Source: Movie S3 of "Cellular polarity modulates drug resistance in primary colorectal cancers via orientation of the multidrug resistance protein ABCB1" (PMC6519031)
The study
The authors grow multicellular colonies from patients' colorectal tumours, first as unattached spheroids in serum-free medium, then either keep them in suspension or embed them in an extracellular matrix gel (Matrigel or collagen I). They study how the surroundings affect the cells' polarity and their response to drugs, and what role integrins (receptors for matrix) play.

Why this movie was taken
It accompanies the experiments in which primary colonies were embedded in bovine collagen I gel with serum, to look at the interaction between colonies and collagen. It is greyscale transmitted-light imaging of live material, with no fluorescent marker, in a single panel; the black areas at the sides are blank borders. The legend does not say which patient's culture is shown, and no inhibitor or antibody is mentioned. The microscope, frame interval, total duration and scale are not given for this movie, and no clock or scale bar is visible in the two frames supplied. It is not stated whether the whole movie shows one field or several.

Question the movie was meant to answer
What happens over time to the embedded colonies and to the collagen gel around them?

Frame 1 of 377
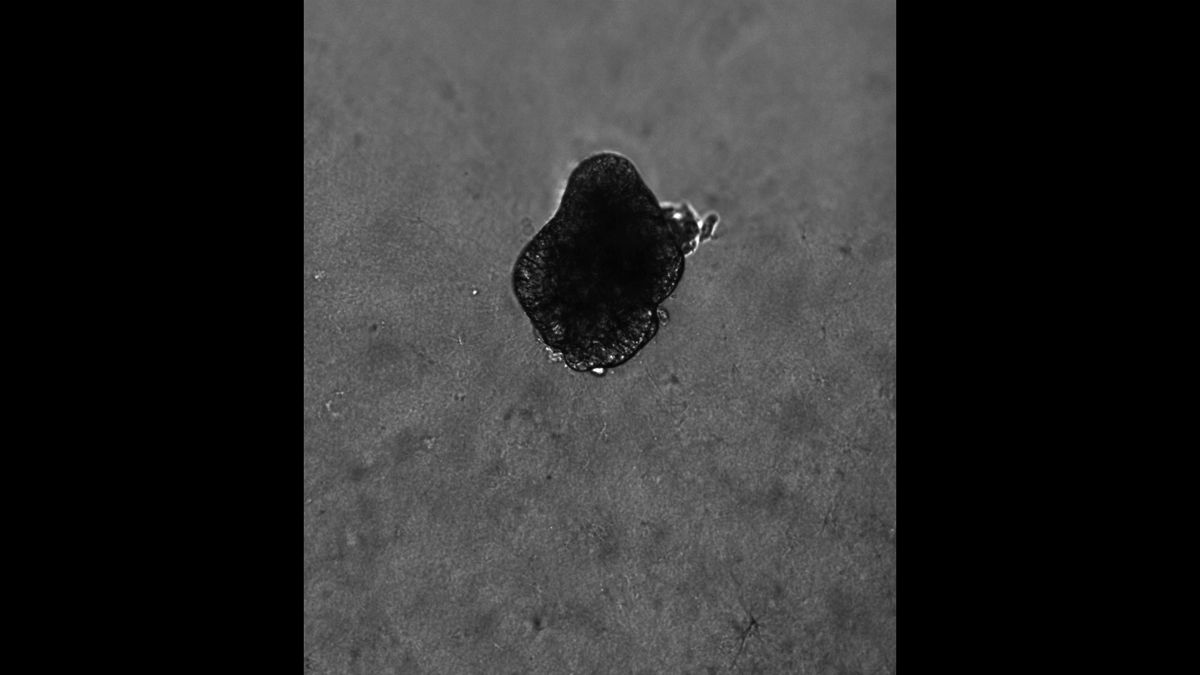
The system is a colony of patient-derived colorectal cancer cells, grown unattached and now surrounded by collagen I. Its cells are epithelial: cell-cell junctions, typically built on E-cadherin and coupled to actomyosin, hold them together as one tissue. At the rim, narrow radial striations suggest tall, columnar cells standing side by side, while the core is too thick to transmit light, so this view cannot tell whether it holds a lumen, packed cells or dead material.

In suspension, organoids of differentiated colorectal cancers form their apical surface on the outside; in Matrigel or collagen I they turn it inward (PMC11794978). Contact with collagen gives the outer cells a ligand for β1 integrins, which colon carcinoma cells use to bind collagen I and form polarised glands in it (PMC1977417), and through which they can pull on the matrix. The movie tests this exchange: whether the colony spreads, reshapes or invades, and whether the gel is pulled in, aligned or degraded.

At this point the colony appears mechanically quiet. Its lobed outline is smooth and sharply bounded, with no protrusions entering the gel, as expected if surface tension and cohesion still dominate. The gel looks mostly uniform, with scattered fine fibres showing no clear radial alignment, so there is little sign of traction yet. The small clumps on the flanks are probably loosely attached or shed cells, some perhaps dying; their bright, rounded look alone cannot settle it.

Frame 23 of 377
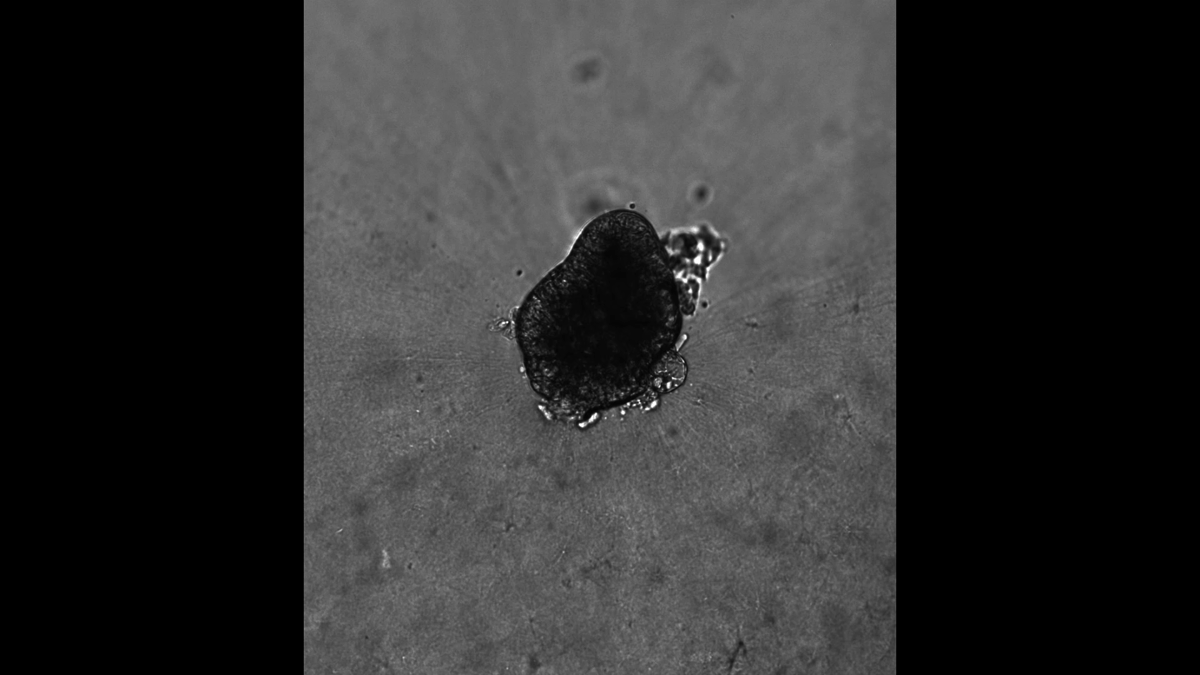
The colony has begun to pull on its matrix. Fine collagen striations now radiate from both flanks and the lower rim, where the gel was nearly uniform before, and they strengthened over successive images. This is the expected signature of actomyosin tension passed to collagen through integrins: fibres turn toward the source of pull and stiffen. Gel above the colony also closes in from both sides, which uniform drift cannot produce. Gel below moves the same way as the colony, at about 60% of its pace, so the gap to a fibre cluster there narrows only because the colony approaches it. Much of the colony's displacement is therefore probably drift or whole-gel movement, not migration.

The main epithelium stays cohesive, its notch smoothed into a more even contour. Activity sits at its edge: a rounded cellular bulge has enlarged on the lower flank, and pointed cells project into the gel on the opposite side. Some clumps I read as shed cells may therefore be attached and pulling. The upper cluster has become larger and more irregular, late in the interval; spreading and breakdown both remain possible.

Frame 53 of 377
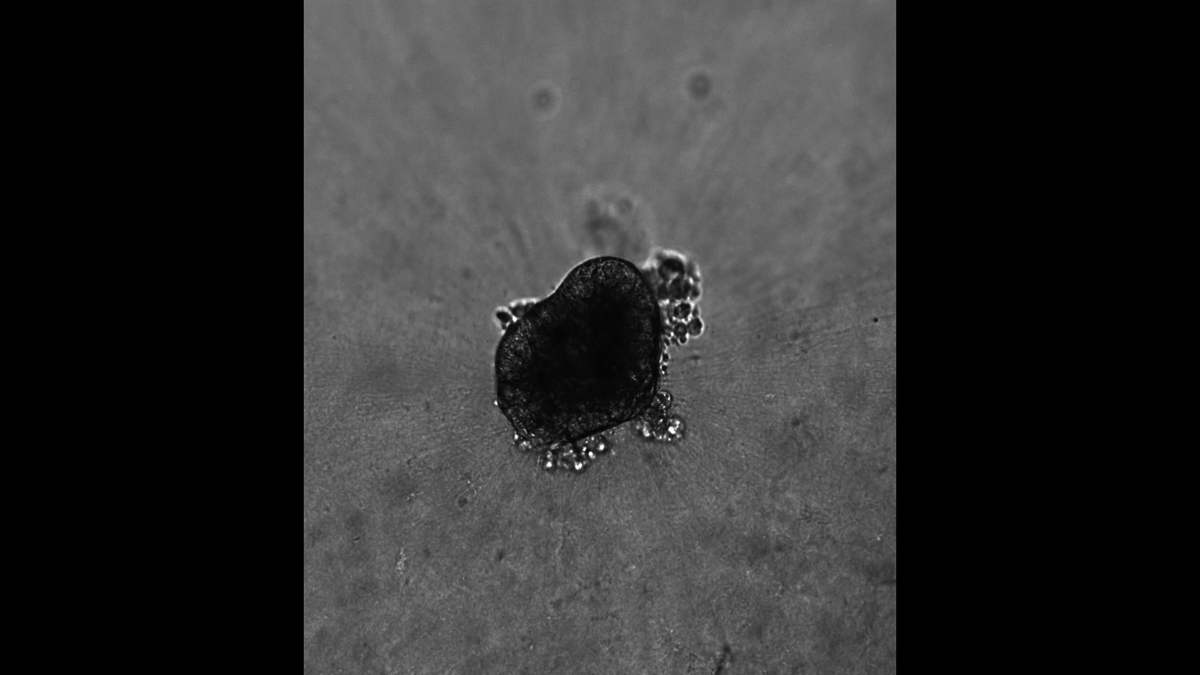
The colony is pulling the gel inward more widely and changing position within it. Radial striations now also converge from above, and gel on its two flanks shifts in opposite directions, toward the colony. Below, both sides shift the same way but by unequal amounts, so the gel narrows there too. Uniform drift cannot produce that convergence, so contractile traction is the better reading. The colony itself moves toward the lower gel farther than the gel around it on any side, and three to five times as far as the gel below. Probably traction around it is uneven, or the gel yields more on one side.

The fringe changes most. Flattened cells along the lower rim are replaced by round, refractile beads, the smooth bulge on the lower flank gives way to similar bodies, and the pointed cells opposite become rounded. These cells are probably detaching or dying, though contractile, blebbing cells could look alike. A spindle-shaped cell reached out along the fibres from one flank midway but did not persist, so this is not sustained invasion. The main epithelium keeps its smooth, striated rim, so cohesion holds.

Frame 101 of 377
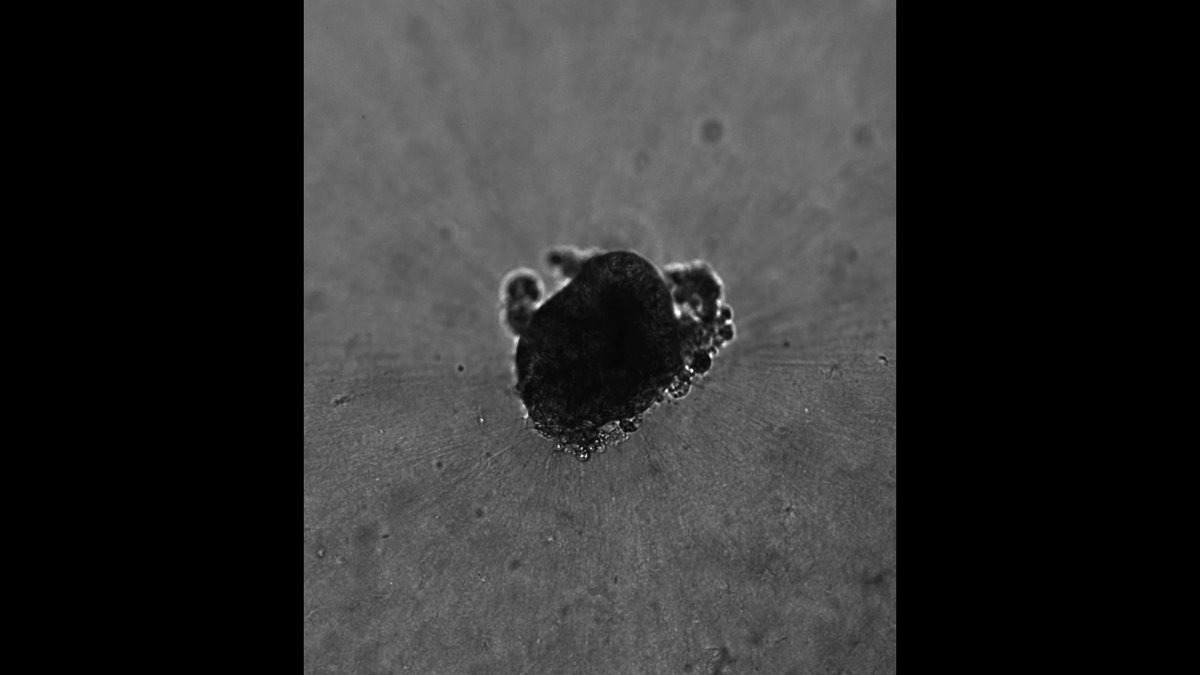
The colony is gathering collagen and peripheral cells toward itself without spreading into the gel. Striations below it and along both flanks become denser and longer, while an out-of-focus body above, possibly held in the gel, approaches steadily although the colony no longer moves downward. This supports continued inward traction; the colony's own shift is small and mostly sideways.

The fringe reorganises. The beads on one lower flank briefly regroup into a rounded lobe of distinct cells, which then gives way to a chain of round cells joining the upper cluster. My earlier reading of this fringe as probably dying was therefore too strong: some cells seem able to re-adhere. On the opposite flank, a separate rounded clump comes into view midway and soon touches the colony, perhaps carried in with the gel.

A thin spindle along the fibres and a small pointed protrusion are both transient. The main epithelium keeps its size and cohesion; its fading rim striations may partly reflect focus.

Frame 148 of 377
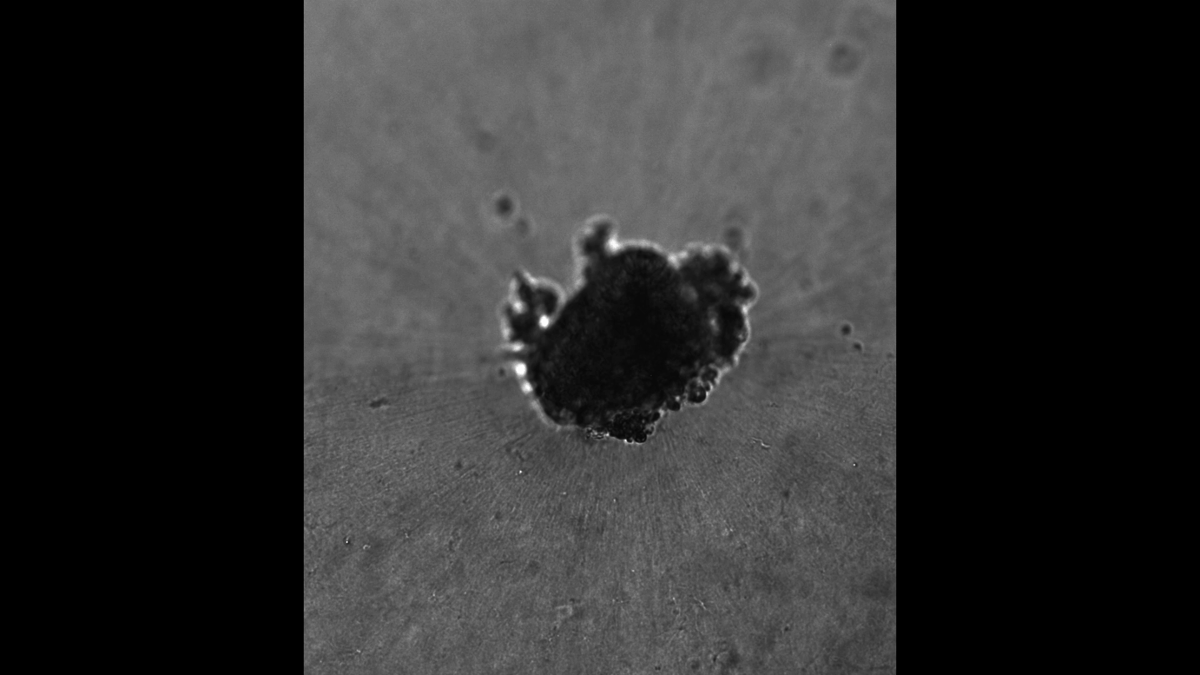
The colony keeps reeling in collagen while its separate fringe cells gather into one mass. Gel landmarks on both flanks move inward, and the out-of-focus body above approaches steadily until it almost reaches the upper cluster. This convergence supports sustained actomyosin traction, with fibres below drawn into a dense radial fan.

The cleft between that cluster and the main epithelium largely closes, and the beads beneath pack into a compact, less refractile lobe. The fringe cells are probably renewing cell-cell contacts, although being pressed together by the contracting gel, or tilting of the colony, could look similar. This further weakens my reading of the whole fringe as dying.

The main body becomes shorter and broader, with its long axis tilting. The small top cluster swings upright fairly abruptly midway, but focus shifts then too, so some reshaping may be apparent. The opposite cluster grows irregular and pointed, and a short projection appears beneath it; neither yet amounts to invasion.

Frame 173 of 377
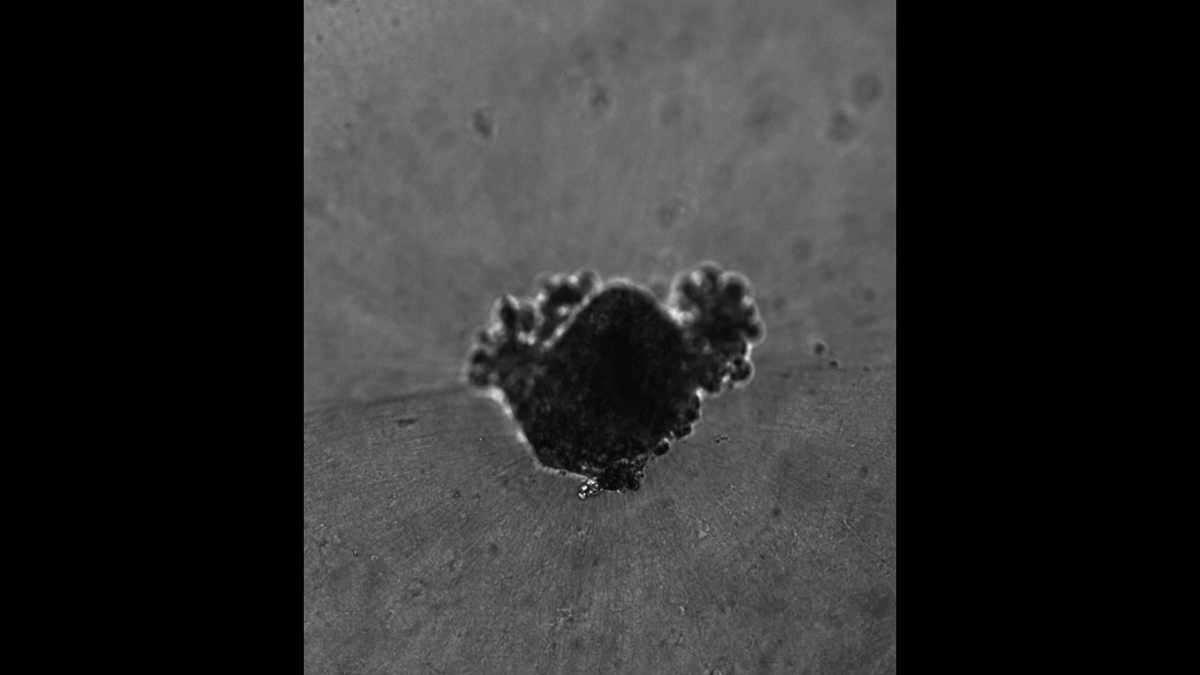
The colony keeps hauling collagen inward, and now seems strained between anchored flanks. Gel landmarks on both sides move toward it by similar distances, while the colony sinks into the lower gel faster than they do. Its main epithelium becomes angular, with a nearly straight edge below one flank, as expected if traction is concentrated at a few attachments. A line in the gel leading to that flank sharpens, perhaps bundled collagen or a crease under tension.

The fringe redistributes. The out-of-focus body above is drawn into the nearby cluster early on, and a rounded bulge then emerges beneath that cluster. The small top cluster tips sideways to join them, forming a ridge of cells along the epithelium's shoulder. The opposite cluster does the reverse: its cleft reopens and it fans into rounded lobes. The closure I reported there was therefore not lasting; tilting or pressing explains it better than renewed junctions. The lobes bulge without extending strands, so I see no clear invasion.

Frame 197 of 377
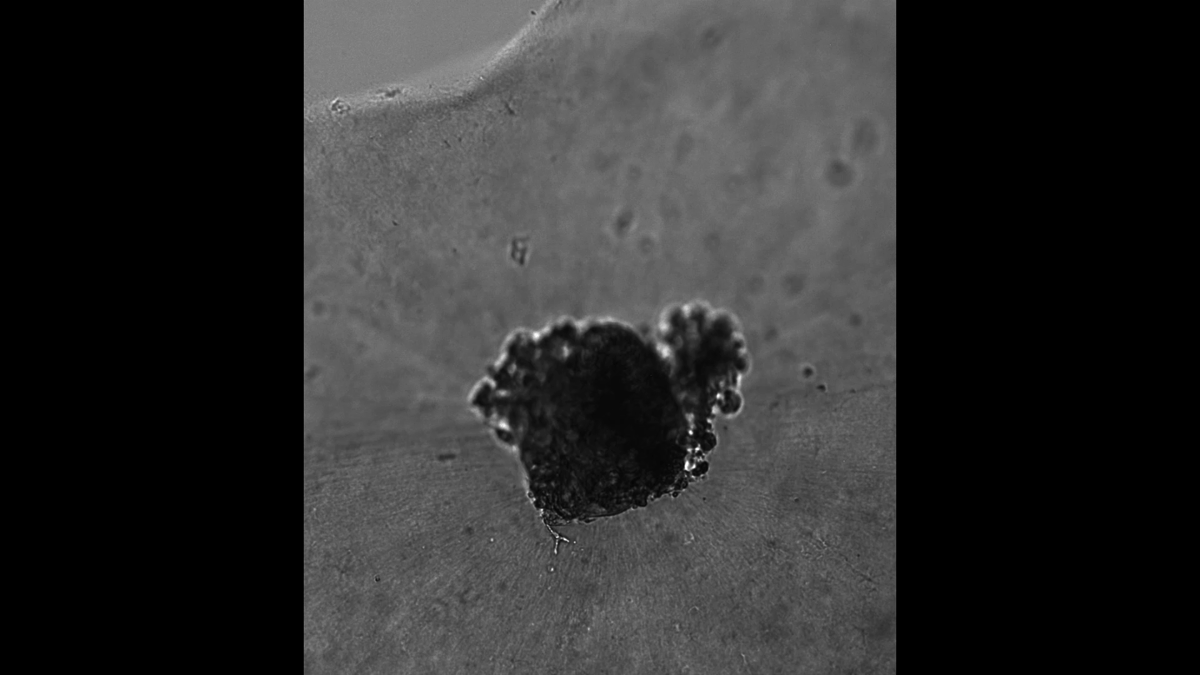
The colony's pull is now consistent with large-scale gel contraction: what looks like the free edge of the collagen enters the upper corner and retracts toward the cells in each successive image, without a pause. Particles between that edge and the colony travel about twice as far as the gel below, so the upper gel is being compacted. Because the lower gel also shifts the same way, part of the colony's displacement is carriage with its matrix. A poorly anchored edge probably explains the downward bias that I attributed mainly to uneven traction around the colony.

The lower clump flattens into the epithelium early on, and the rim ends straighter, with elongated contours suggesting cells stretched along the gel. A branched, spiky cell appears just off one lower corner, initially separate, then linked to it by a thin process. It may have left the colony or been drawn in from another focal plane; integrin-based gripping is plausible, but this is not yet collective invasion.

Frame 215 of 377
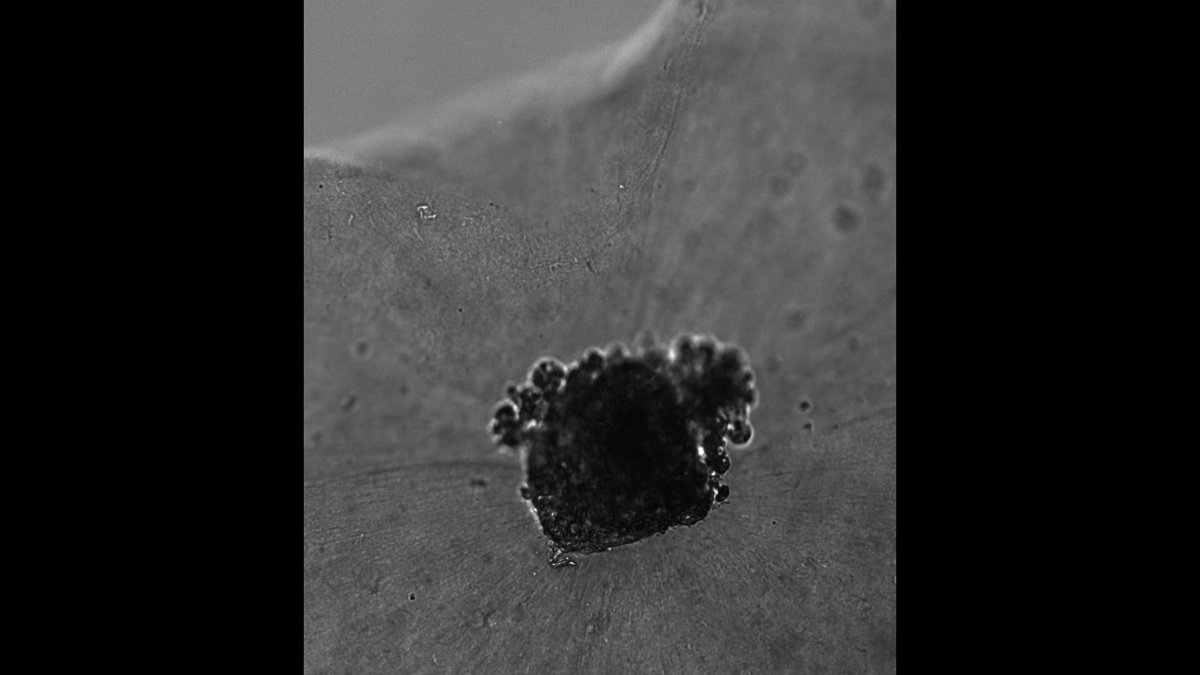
The colony keeps drawing in the upper, poorly anchored gel, which now appears to buckle as well as shorten. The free collagen edge retracts further in each successive image, and a long crease forms from it toward the colony, probably a fold or fibre bundle under tension. An out-of-focus body above closes on the colony's top much faster than the colony descends, and gel markers on both flanks converge on it while sinking with it, so traction and carriage still act together.

The branched process at the lower corner first lengthens, then bends against the rim and shortens. Retraction or being overrun by the sinking colony both fit; sustained invasion does not. The straight lower rim persists. The clefted cluster is pressed back against the epithelium, while the opposite shoulder resolves into rounded lobes, partly through focus.

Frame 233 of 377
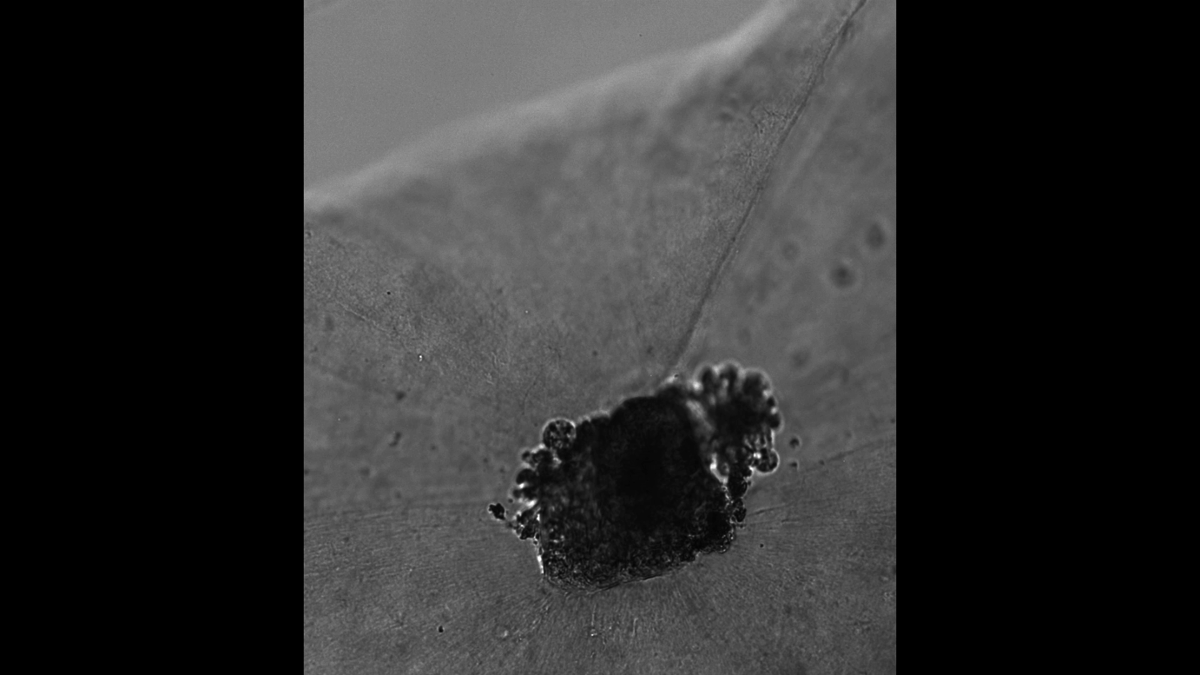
The colony still draws in the poorly anchored upper gel, and the crease now runs as a sharp, nearly straight line from the free edge to the notch at the colony's top. Its continuity suggests that the load is concentrated along it. A taut fold seems likelier than a fibre bundle alone, since the gel on its two sides focuses differently. Particles in the upper gel move toward the colony much faster than it sinks, and markers on both flanks converge, so compaction continues on top of carriage.

The epithelium responds as a cohesive, deformable tissue: its top becomes peaked where the crease meets it, then slopes more smoothly, while the cleft beside the lobed cluster widens, though tilt may contribute. The opposite lobes are pressed down along the flank.

At the lower corner, the branched process folds against the rim and disappears as a projection, further weakening invasion. A dark body nears that flank and ends joined to its beads by a thin process, probably gel-borne cells or debris being captured.

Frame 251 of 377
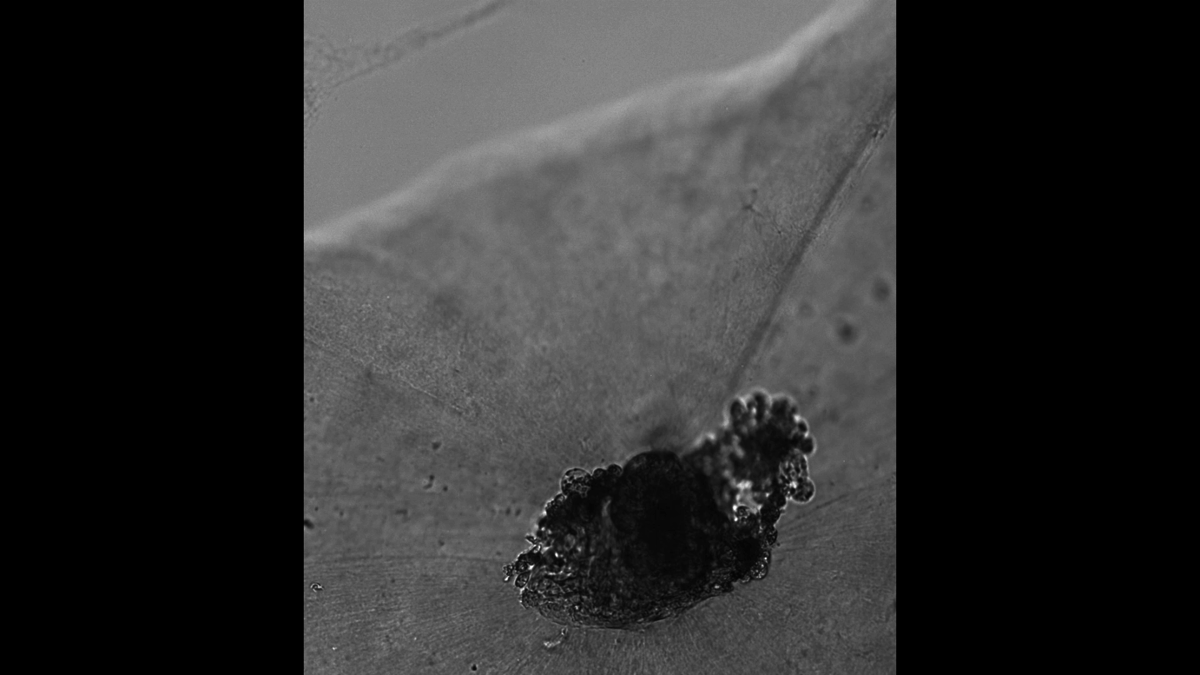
The colony is still gathering gel, but more of its motion is now carriage with the matrix. The free edge retracts by about as much as the colony descends, while markers on one flank still converge on it and the fibrous upper gel beside the crease moves faster than either, so compaction continues unevenly. The crease slides from the epithelium's peak to the base of the lobed cluster and blurs; the peak relaxes into a dome, which fits load shifting to the cluster, though focus changes too.

The cluster lags behind the sinking epithelium and is drawn sideways, leaving a loose bridge of cells between them. On the opposite side, the epithelium widens into a thinner apron, where rounded cell outlines become visible beside the narrower dark core. Cells may be rearranging under tension, or the colony may be tilting. Its lower rim bows outward, so the straight edge was not lasting.

The dark body at that flank merges with the beads, supporting capture. No strands invade.

